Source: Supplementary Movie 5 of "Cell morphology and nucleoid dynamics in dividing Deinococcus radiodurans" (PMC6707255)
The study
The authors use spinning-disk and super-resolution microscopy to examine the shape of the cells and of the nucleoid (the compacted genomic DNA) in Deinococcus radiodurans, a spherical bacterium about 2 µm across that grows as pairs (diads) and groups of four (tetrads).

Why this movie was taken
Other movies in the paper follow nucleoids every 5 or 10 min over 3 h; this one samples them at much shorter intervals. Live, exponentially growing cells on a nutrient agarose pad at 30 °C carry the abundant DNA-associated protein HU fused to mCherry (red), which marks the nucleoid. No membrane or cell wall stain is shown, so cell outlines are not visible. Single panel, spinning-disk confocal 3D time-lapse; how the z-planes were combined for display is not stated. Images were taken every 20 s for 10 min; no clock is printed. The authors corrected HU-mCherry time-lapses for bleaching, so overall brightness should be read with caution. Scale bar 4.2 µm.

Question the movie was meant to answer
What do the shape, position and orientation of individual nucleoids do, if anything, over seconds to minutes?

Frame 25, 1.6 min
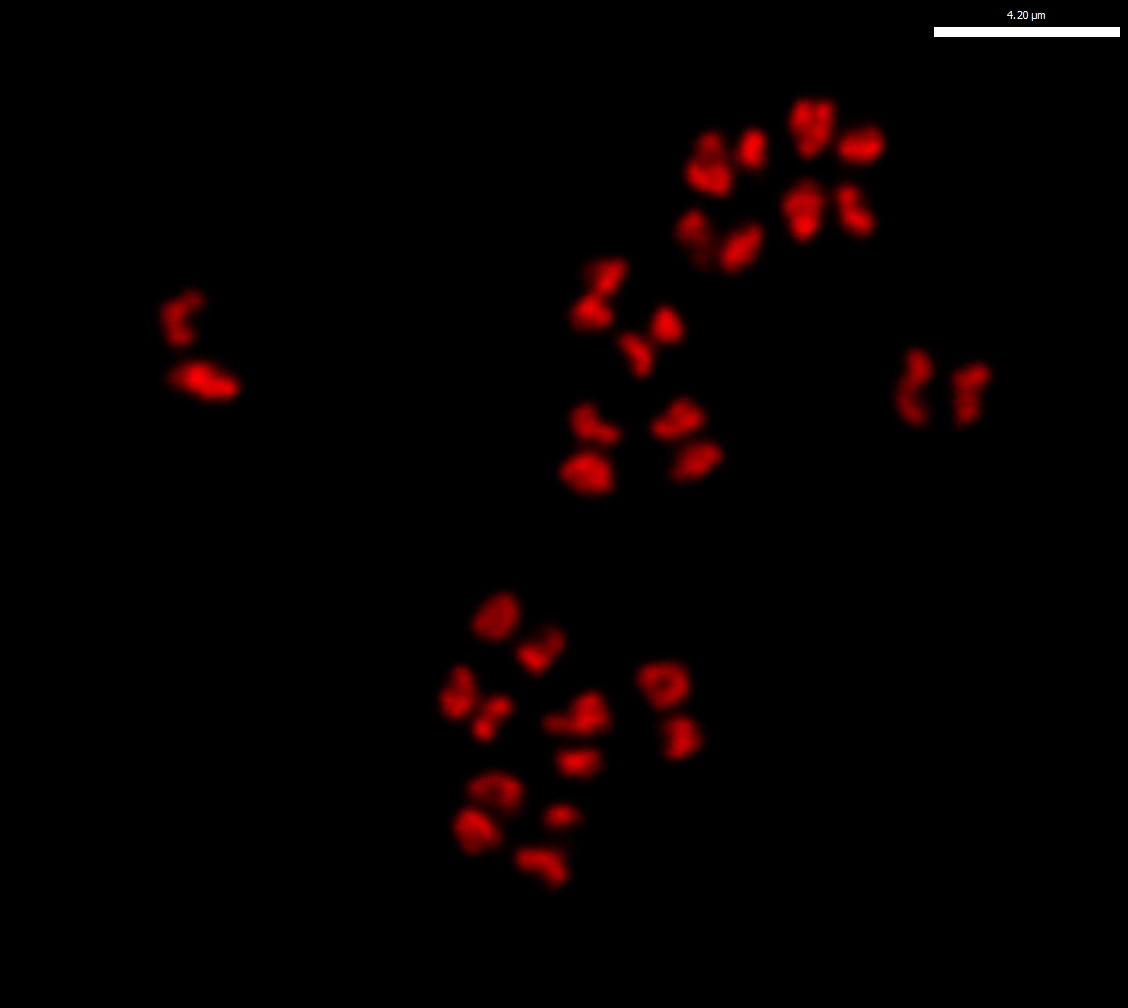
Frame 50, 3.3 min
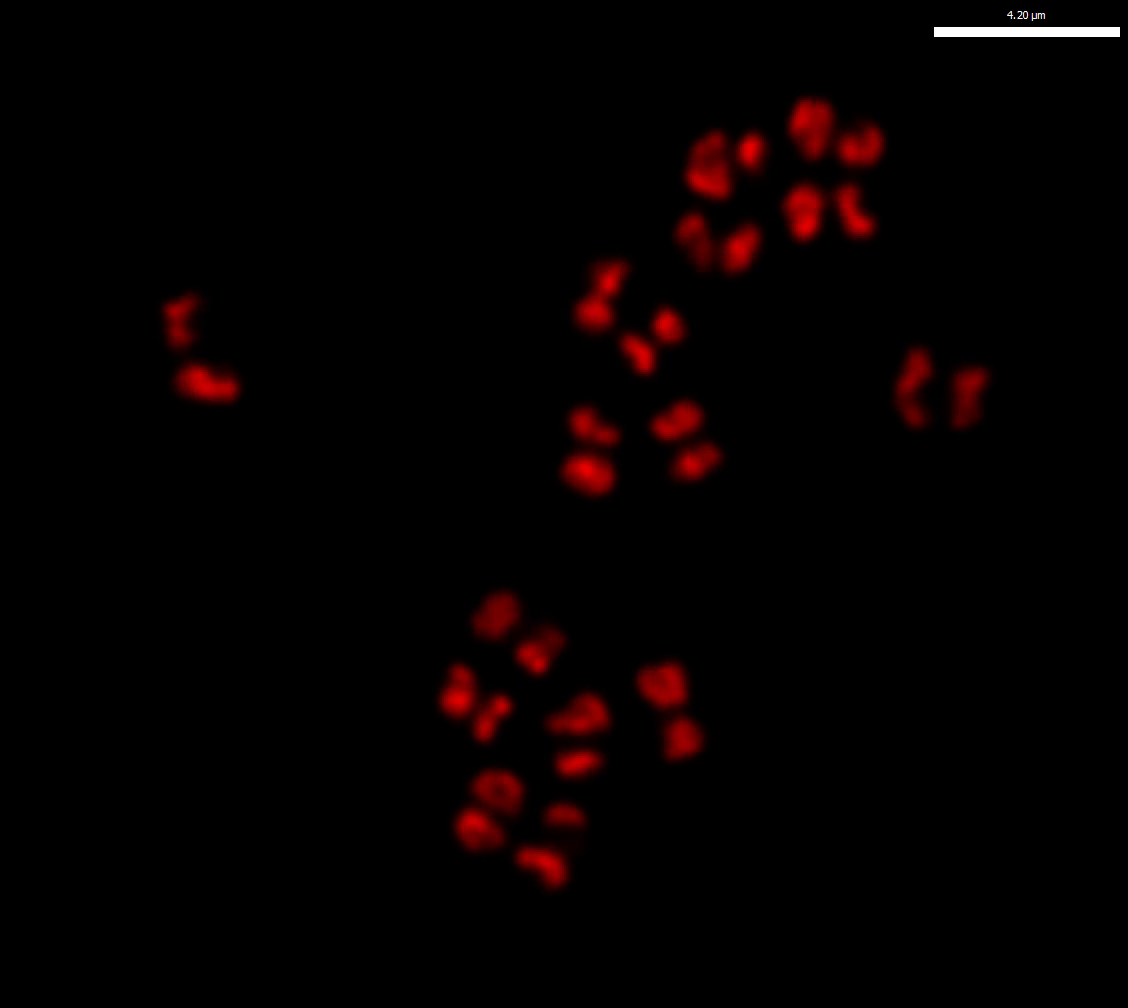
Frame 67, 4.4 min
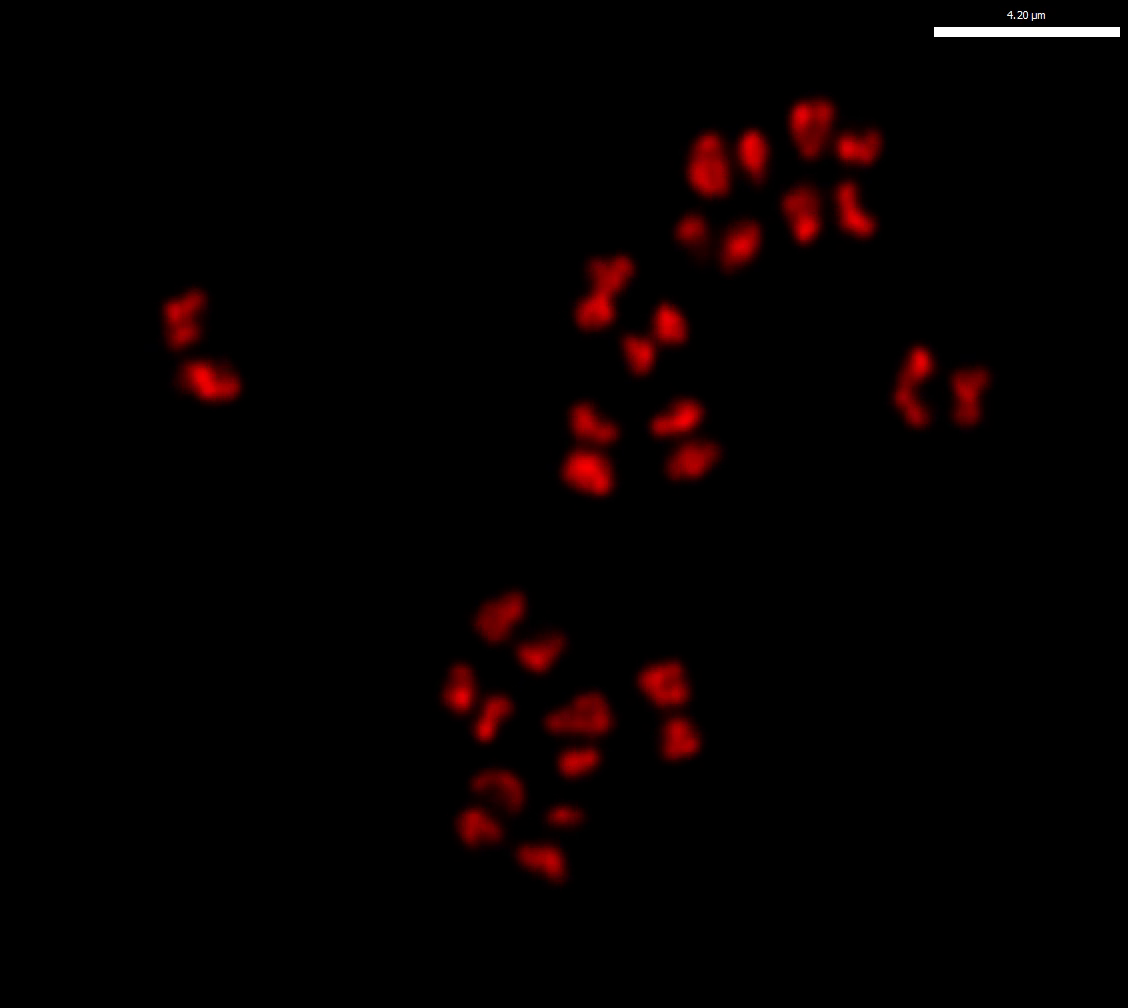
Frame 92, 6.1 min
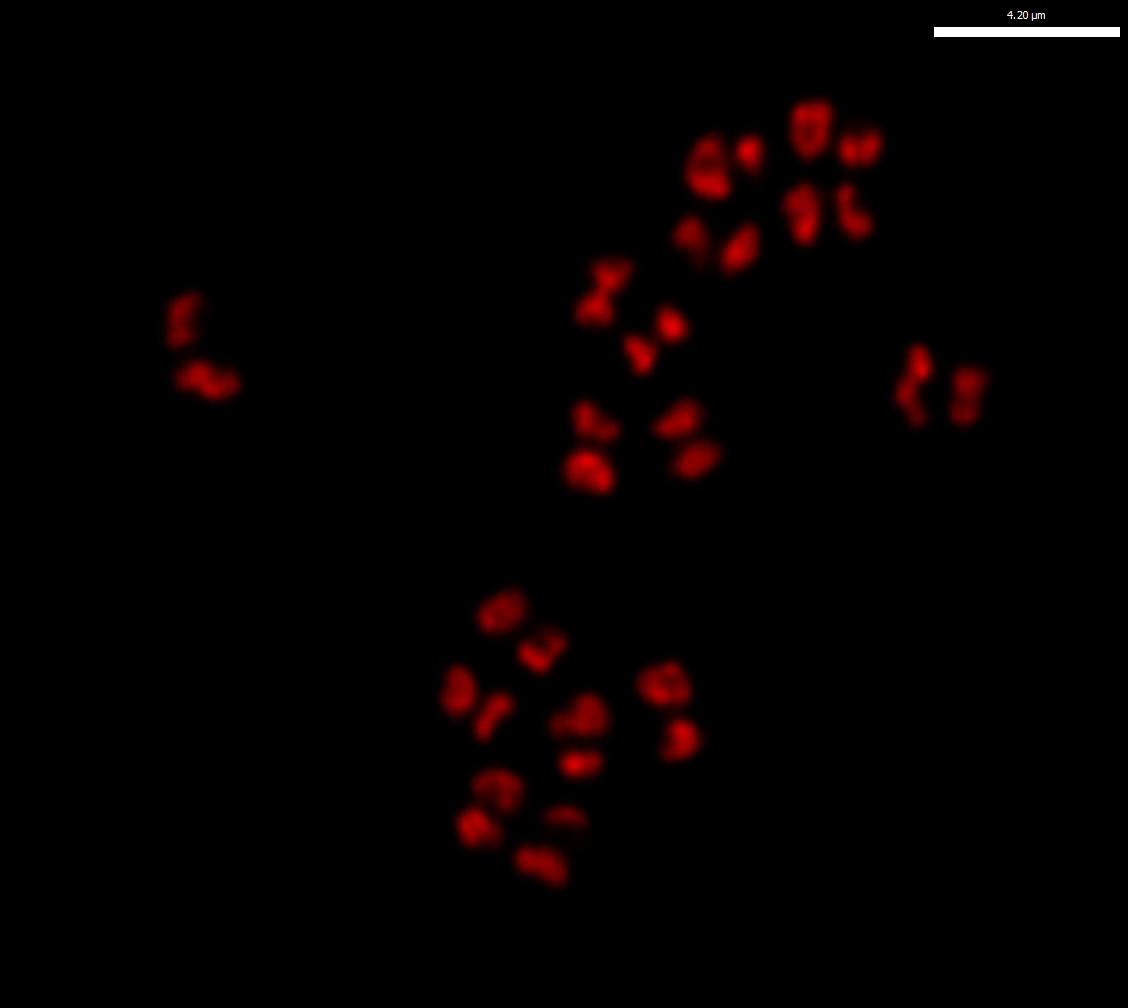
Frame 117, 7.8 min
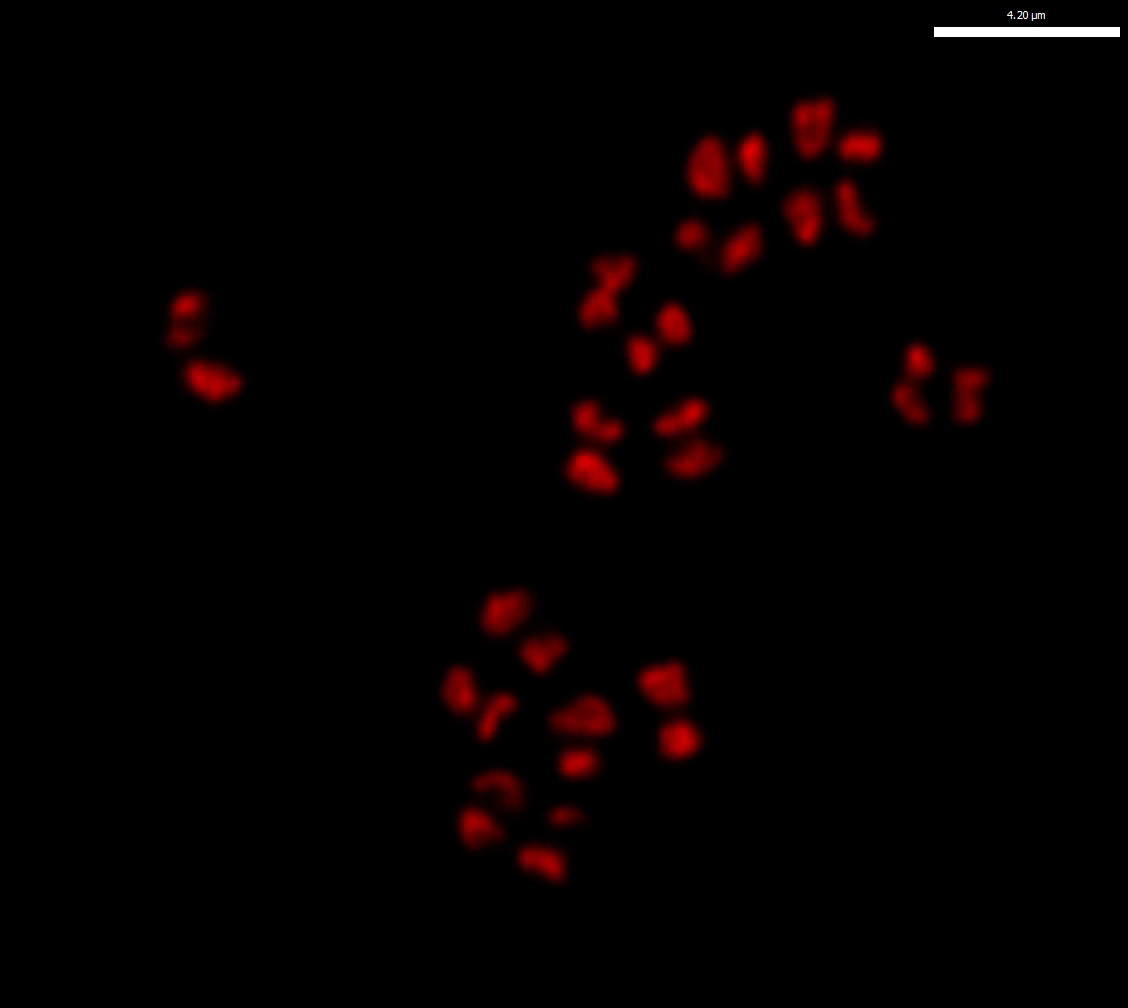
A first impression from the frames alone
An elongated nucleoid thins repeatedly at one off-centre site, then appears as three masses. Seen: a compact upper lobe and a longer, paler lower crescent share a link that thins early (about 1.1 min), again at 5.5-5.7 min, strongly at 7.2-7.8 min, partly recovers, and is weakest at 10.0 min, when the crescent also looks beaded. The weak point stays at about the same place on a nearly constant axis. Established: an elongated nucleoid is expected as D. radiodurans prepares to segregate its DNA. Inference: segregation may proceed through reversible near-separations at a preferred site rather than by steady parting. The split is uneven, and three masses do not fit a simple two-way partition, so the beads could instead be separately packed genome copies. Blur and sampled depth can alter the apparent depth of the gap.

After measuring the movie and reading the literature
Bacterial DNA body flickers, then notches mid-length
In one Deinococcus cell the packed DNA shows a notch whose depth flickers from image to image and whose place shifts, then stays near the middle with about half of the signal on each side, which fits DNA being shared between two future daughter cells, though division itself was not seen.

The claim was that an elongated Deinococcus nucleoid nearly parts, recovers and parts again at one off-centre place, ending as three unequal masses. I measured the weakest link (saddle height over the lower of the two peaks it separates) in every distinct image.

What went against a strong reading comes first. The late deepening looks like a step in this cell (p=.0115), but after correction for 31 objects it is not significant (.36); 9 of 31 objects show an uncorrected shift, 6 deeper and 3 shallower. No membrane is labelled, the projection is unstated and the cell is not followed to division, so septum, phase and outcome are untested. Only 19 distinct images exist, so clock times are approximate.

The notch itself is real and is the deepest of 31 (.39; next .54). It dips at the third and eleventh images, recovers to .87, then stays at .39-.64 for the last six. The values are uncorrelated from image to image around their trend, so the early dips are single-image flickers. Flicker of similar size occurs in 4 of 4 compared controls (.074-.094 against .114). Axial sampling cannot be excluded for single dips.

Three parts of the description fail. The weak point moves in the first eight images (0.16 um SD) and then stays (0.05 um). From then it is near mid-length, with 51-57% of HU signal above it in 11 of 11 images: the split is nearly even. Three peaks come and go in 7 of 19 images, and in 5 of 30 other objects. A compact half and a two-ended crescent half suffice. In two clear bilobed controls the weak site is fixed from the start while its depth flickers, so a steady flickering waist is common, and the early shift is not repeated.

Over hours in Movie 3, 3 of 3 elongated nucleoids measured carry a lasting notch and later several peaks; halves are near-equal in 2 of 2. The paper describes rods becoming branched, then double crescents or rings joined by short DNA, and nucleoids reorganizing within seconds (Fig. 3; Supp Fig 8). It plots no notch depth over time that I found.

The nearest paper opened, on E. coli HU-mCherry, already notes that shallow constrictions can be transient and defines onset by persistence. Blobs splitting and merging within minutes are also known.

What is left is a Deinococcus instance, with a possible place-then-deepen order in one cell. A membrane-stained, full-volume series at 20 s over 30 min on many cells would decide it.

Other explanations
1. Reversible near-separations at a preferred site before segregation (reader): 10%. For: u2 and u10 dips fall at y 382, the later site; controls I and P keep one site throughout (SD 2.3-3.6 px) while depth flickers, so a fixed flickering waist is real in 2 of 2 clear bilobed controls. Against: in the target 6 of the first 8 saddles lie elsewhere; dips last one image; I and P do not part in the movie, so flicker is not shown to lead to segregation.
2. Tilt, axial sampling or display as main cause of the dips: 11%. For: normalised total varies about 7% between images; saddle correlates .56 with field brightness and .73 with that of control A. Against: correlation with own total only -.33; I, P, V, F and the mate correlate -.22 to .38; axis steady; smoothing and offset do not remove it. It cannot be excluded for single-image dips.
3. Beads are separate genome copies: 4%. For: 4-10 copies per cell. Against: peaks merge and change partner; HU cannot identify copies.
4. HU moves without DNA: below 1% as sole cause, untested here; HU and Syto9 correlate .958 in the paper, and FRAP shows HU exchanging within seconds.

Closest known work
Nearest: PMC11067062 (opened, passages; E. coli HU-mCherry, 1 min images). It states that 'the nucleoid is dynamic and shallow constrictions can be transient', defines onset as the time from which a deep constriction stays present, and shows lobes transiently remerging. Same: transient HU notches before a lasting one. Differs: rod-shaped species; the Deinococcus nucleoid is multi-copy.
PMC6707255 (opened; source): same organism and shape sequence; no quantified minute-scale notch.
PMC6522522 (opened, passages; widened E. coli): HU-labelled blobs split and merge within minutes. Differs: ring chromosome in shape-altered cells.
PMC12187137: search listing only, not opened.
Left as new: the same behaviour measured in Deinococcus, and a notch site that shifts and then stays, in one cell.

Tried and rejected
Crops in checks missed the cell. A first Movie 3 measurement used wrong boxes and too much smoothing and failed its positive control; replaced. The trough list in a check was hand-entered and at u5 and u7 was not the deepest midline minimum; replaced by an automatic tracker, which gives a similar shift but a looser final SD (0.05, not 0.02 um). Fixed-row and watershed mass cuts agree at about 55:45 from u8. Movie 2 segmentation merged some neighbouring cells and was not used as a count. Rejected: same place throughout, off-centre, uneven split, beads only at 10 min, and the step as evidence special to this cell.

